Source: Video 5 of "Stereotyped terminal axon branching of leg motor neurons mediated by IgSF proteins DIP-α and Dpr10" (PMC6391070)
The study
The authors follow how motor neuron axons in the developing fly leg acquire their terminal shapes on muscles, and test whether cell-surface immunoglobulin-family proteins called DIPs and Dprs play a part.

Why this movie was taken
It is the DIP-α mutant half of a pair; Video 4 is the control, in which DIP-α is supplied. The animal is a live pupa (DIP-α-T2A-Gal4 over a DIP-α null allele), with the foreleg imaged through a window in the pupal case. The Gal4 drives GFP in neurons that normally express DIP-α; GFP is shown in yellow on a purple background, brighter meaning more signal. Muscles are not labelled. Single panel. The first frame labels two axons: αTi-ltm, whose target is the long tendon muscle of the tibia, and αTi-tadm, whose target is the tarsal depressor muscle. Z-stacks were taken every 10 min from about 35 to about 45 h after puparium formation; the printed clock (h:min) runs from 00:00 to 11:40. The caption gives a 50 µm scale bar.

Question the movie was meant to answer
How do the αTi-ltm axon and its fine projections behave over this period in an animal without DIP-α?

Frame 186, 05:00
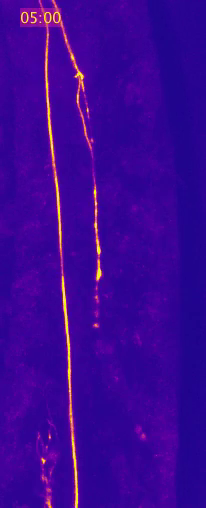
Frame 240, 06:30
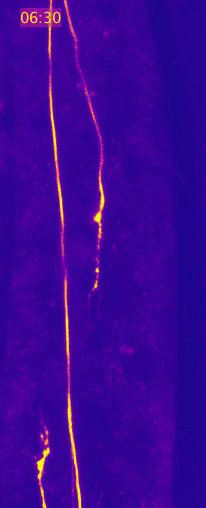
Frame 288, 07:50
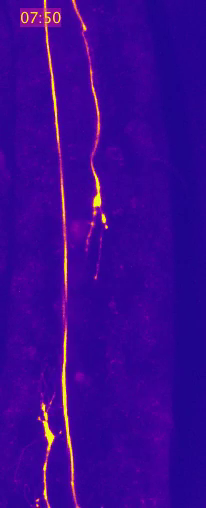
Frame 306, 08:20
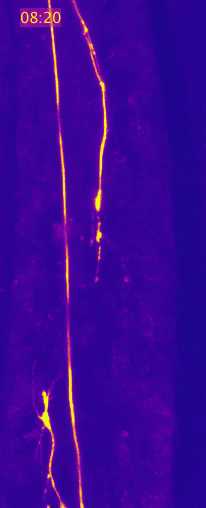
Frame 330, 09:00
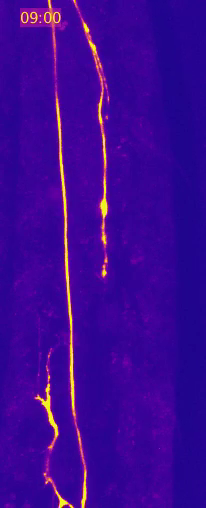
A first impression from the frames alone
ΑTi-ltm twice produces a long parallel strand from near the same proximal bend, and both are lost: possible failed equivalents of the control's branch. Seen: a strand bypasses the bend at 04:30, is bright and beaded by 05:00, and is gone by 05:30. A second runs beside the shaft from near the bead at about 08:20–09:20, then closes on the shaft and disappears. Both lie mainly on the side away from αTi-tadm, whereas the short spurs near the terminal face αTi-tadm. They last about an hour, longer than most spurs. At 04:30 the strand seems to meet the shaft again distally, so it may be a collateral that zips back onto its parent, or a split in the process. Inference: because the control's lasting branch points away from αTi-tadm, these strands may be the true branch attempts, failing by re-fasciculating with the parent rather than by ordinary filopodial retraction.

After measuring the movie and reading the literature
Mutant fly axon twice grows a temporary side-strand
In one fly lacking the adhesion protein DIP-α, a leg motor axon twice showed a thin strand about 27 to 36 µm long beside its own shaft, each lost after roughly 70 to 90 minutes, at a spot much nearer the leg joint than where the one filmed control axon made its lasting branch.

What these movies cannot test comes first: there is no muscle or second-axon label in Video 5, no z information, 10-min steps and one animal per genotype. Cell identity, mode of loss and dependence on DIP-α are therefore inference.

The strands themselves are real: 2 episodes on 1 axon. Side-peak counts along the straightened αTi-ltm shaft rise and fall from 04:20 to 05:30 (about 28 µm long) and from 08:20 to 09:50 (about 36 µm, beads to 10:00). Both lie on the side away from αTi-tadm; the other side is zero during them apart from three rows. False positives elsewhere reach 12 rows, against peaks of 48 and 42. Both start at one bend or bead that can be followed by eye from about 02:00.

The proposed meaning is not supported. The control's lasting branch lies about 115 µm from the femur-tibia bend; the mutant node lies about 26-32 µm from it. A second, weaker landmark agrees. With one axon each, read by eye on an assumed common scale, this argues against equivalence but is not a population result.

Re-fasciculation is not shown, nor is it excluded. In strand 1 the far end receded about 12 µm relative to the node and carried an off-shaft bead. Strand 2 did not recede smoothly: its end held still, it beaded, and stray peaks appeared farther out at 09:40-09:50. Off-shaft signal was not retained in the shaft, but the distal shaft fluctuated as much. A zipper from a distal contact would look similar.

I favour transient collaterals of αTi-ltm (about 55%), possibly running along a neighbouring Ti-ltm bundle. Strand 1 stays straight while the shaft bows, and in the other mutant movie a side process overlaps a VGlut-labelled bundle on this side. That process is more distal, earlier and not seen to be lost, so it is no repeat: 0 of 1. The control shows a single proximal shaft by eye, although the count there was noisy and some time points failed.

The paper already says that mutant projections form and none stabilise, and Fig 6B arrows the root of strand 1 at 39:50 APF as a filopodial projection. The companion paper reports the same failure in embryos; transient proximal-shaft protrusions are known in zebrafish motor axons. What is left is a small descriptive addition: two hour-scale strands from one proximal node in one mutant axon.

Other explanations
(1) Zipping back onto the parent, about 17%. For: strand 2 is close to the shaft (3-5 px) and becomes apposed; strand 1 seems to touch the shaft distally at 04:30 and 05:00; a distal contact zipping proximally would also look like recession. Against: off-shaft end bead (strand 1), still end bead (strand 2), no lasting shaft gain (weak). Not excluded.
(2) Two fibres or a split process separating in projection, about 12%. For: parallel, possibly closed distally; no z data. Against: side signal zero for most time points before and between; total proximal signal rises and falls with strand 2.
(3) Failed equivalent of the control's lasting branch (first reader), about 8%. For: same side; an hour-scale life. Against: position, 1 axon each. At 01:30-02:10 the control branch is about 290 px (115 µm) from the femur-tibia bend and the mutant node about 65-80 px (26-32 µm); from the distal tadm corner, about 88 µm (control, 10:50) against about 200 µm (mutant, corner extrapolated). These were read by eye from gridded frames, and tadm is itself altered in mutants, so the second landmark is weaker. The paper puts the lasting branch in the distal region.
(4) Another neuron or debris, about 8%. Debris at 06:30-06:50 is round and brief; transient GFP in another axon cannot be excluded.

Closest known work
Nearest: PMC6391070 (source, opened): the same movie, unstable mutant projections, strand 1 arrowed. Left as new: length, lifetime and a second strand from the same node. 
PMC6391064 (opened): DIP-α mutant RP2 axons still extend protrusions at muscle 4 that fail to stabilise; defasciculation intact. Same principle; fixed embryos and larvae, no parallel strand. 
PMC3549987 (opened): live zebrafish CaP motor axons; short-lived protrusions on the usually branch-free proximal shaft, stabilised in plexin A3/turnout mutants. Same kind, opposite effect. 
PMC5478281 (opened): zippering between axon shafts in culture; bears only on the zipping rival, and concerns different axons.

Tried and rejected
Splice/ghost: independent stacks, a check. Symmetric halo: opposite side 0 except 3 rows, a check. Match to the control's branch point: fails on two by-eye landmarks, checks. Shaft-intensity test for re-fasciculation: undecided, a check. Control: the segment 28-148 px proximal to the branch gave at most 1 strand-side row, but it missed the joint-proximal part; a nearer-joint segment gave 8-12 strand-side rows at 06:10-06:30 and up to 17 tadm-side rows, with five time points not traced. On viewing, a single ltm shaft is seen and I attribute those counts to the nearby tadm axon or background, which is a judgement by eye. Corrected: a check labels (10 min late); strand-1 recession (12 µm relative to the node, not 20).

